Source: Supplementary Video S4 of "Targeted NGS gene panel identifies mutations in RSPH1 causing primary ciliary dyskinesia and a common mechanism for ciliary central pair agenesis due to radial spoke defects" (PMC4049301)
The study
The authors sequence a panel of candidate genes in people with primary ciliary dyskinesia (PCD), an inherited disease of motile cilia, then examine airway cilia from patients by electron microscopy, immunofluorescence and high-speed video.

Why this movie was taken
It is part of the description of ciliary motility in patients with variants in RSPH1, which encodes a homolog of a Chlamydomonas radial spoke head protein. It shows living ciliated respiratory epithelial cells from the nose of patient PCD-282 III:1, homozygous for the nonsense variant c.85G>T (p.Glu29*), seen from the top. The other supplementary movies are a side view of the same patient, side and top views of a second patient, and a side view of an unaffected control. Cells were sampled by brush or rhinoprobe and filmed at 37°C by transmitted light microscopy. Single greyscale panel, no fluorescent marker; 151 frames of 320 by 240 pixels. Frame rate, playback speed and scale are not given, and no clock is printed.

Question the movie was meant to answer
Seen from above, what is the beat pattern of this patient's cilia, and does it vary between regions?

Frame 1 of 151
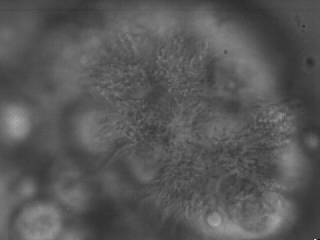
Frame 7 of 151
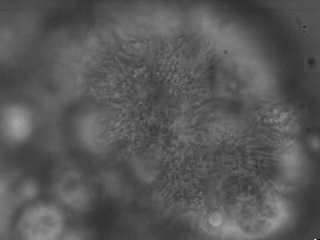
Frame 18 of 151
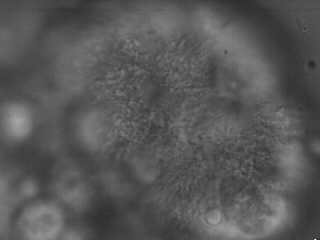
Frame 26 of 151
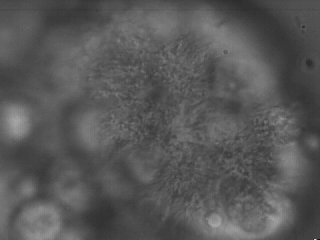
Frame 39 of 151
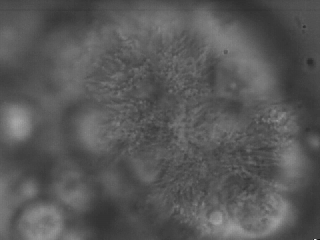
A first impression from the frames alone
Neighbouring regions of one clump hold different beat periods and drift in and out of step. Seen: lower-margin leans peak near 1, 21, 43, 69, 94, 120, 147 (about 24 frames), the adjoining tuft near 7, 39, 72, 104, 136 (about 32), and the upper-left near 20, 47, 70, 95, 122, 148 (about 26). The first two are opposed near 43, lean together near 70 and 98, and are opposed again near 132. One travelling wave of constant frequency cannot do this. Inference: each cell or patch keeps its own rate and fluid coupling is too weak to lock them. Frequency patches also occur in normal airway epithelium, so a link to RSPH1 is unproven.

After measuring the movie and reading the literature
Neighbouring cilia patches beat at different steady rates
In one clump of nose cells from a patient lacking RSPH1, adjoining patches of cilia beat at steady but unequal rates, one repeating every 25 frames and its neighbour every 32 to 33, so they slide in and out of step.

Do cilia in different parts of one clump beat at different rates, or only at different moments of a common beat? In this clump they beat at different rates. What cannot be shown comes first: there are no cell outlines, no test of fluid coupling and no control seen from above, and the single control side view also shows unequal local periods, 32-33 frames in three neighbouring edge boxes and 36-39 in nine others. That control is short and shaken, but it gives no support for an effect of RSPH1 loss.

What is seen is firm. All 14 rhythmic tiles of the lower margin repeat every 23-28 frames, median 25; all 14 rhythmic tiles of the adjoining tuft repeat every 30-37, median 32. The split holds in both halves (14/14 and 13/13, then 12/13 and 15/15), and over the clump tile periods agree between halves, 82 of 96 within three frames. Tiles are not independent and boxes were chosen after mapping, so the repeat in time is the main safeguard. Sway measured separately gives periods of 23, 23, 27, 25 against 30, 32, 35, 34; the patches oppose near frame 39, agree near 72 and oppose near 140. Relative phase advances 1.29 cycles in 130 frames, which no single-frequency wave can do. Random jitter about a shared period is improbable.

Some measurements qualify this. Inside the lower region the rates mix: sway there gave 35 frames, with a phase slip near frame 60, and higher up the fast strip is only about 30 pixels wide. The upper left is not one oscillator at 26 frames but two patches, near 28 and 31.

The likeliest reading is that each patch is one cell or a few cells with its own rate, not locked to its neighbour. The cell identity and weak fluid coupling remain inference. Depth layers in the domed clump, or load from attached debris, are not excluded.

In the second patient's top view one patch keeps a 15-frame rhythm not shared by the left half. The same patient's side view is suggestive only, and the other side view is unusable.

The source paper gives normal mean frequencies and calls the cilia uncoordinated; no map of local rates was found. Stable frequency patches are known in wild-type zebrafish nose, and cilia on one human bronchial cell share a rate. What is left as new is a measurement in one RSPH1-null clump: an expected behaviour, soundly seen, with cause untested.

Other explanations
1. Shared rate with random jitter: against, P = 0.005 even with doubled jitter, and tile periods repeat between halves; under 3%.
2. One constant-frequency travelling wave: excluded by the 1.29-cycle phase gain; under 2%.
3. Layers at different depths in a domed clump, so patches are not true side-by-side neighbours: not excluded, and would keep the unequal rates but not the statement on coupling; about 20%.
4. Optical harmonics: against, 25:33 is not an integer ratio and each patch has its own second harmonic at 0.080 or 0.061; under 3%.
5. Load from the attached round body (about 35 frames) and small bright sphere (about 25 frames): each moves at its neighbours' rate, so passenger or load cannot be told; about 15%.
6. Specific effect of RSPH1 loss: not supported; control edge also varies; about 10%.

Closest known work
Nearest: PMC9940908 (opened), wild-type zebrafish nose: beat frequency heterogeneous, organised in patches stable over time, better matched to individual cells than to the whole carpet, limiting synchrony to local domains. Same phenomenon; different species and genotype.
PMC5799192 (opened), human bronchial cultures: cilia on one cell beat at one frequency; a frequency map is cited. Same kind of tissue; control, asthma and COPD donors, not PCD.
PMC10394421 (opened) and PMC6467870 (opened): methods for frequency maps and coordination length in cultures.
PMC4204823 (opened, only the abstract matched): Spag6-null mouse tracheal cilia slowed and unsynchronised.
PMC3562218 (opened): PCD beat pattern measures including central complex cases; no spatial rate map in the passages read.
PMC8827335 (opened): only references matched, uninformative.
Left as new: only the measurement in one RSPH1-null patient clump.

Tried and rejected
Pixelwise peak map too noisy. Flow in the inner lower box misleading because rates mix. Side-view spectra along the cilia band too coarse; repeated after registration. I first judged S5 too short to test; 61-frame cuts of the main movie still separate the two patches (14/14 v 14/14 tiles in the first cut), so length alone is no excuse, and the registered test was run; it did not show a uniform control. S1 fast periodicity set aside as largely image shake. S2 peak near 4 frames not used as a beat rate. Conversion to Hz not made in the claims: frame rate is not given.

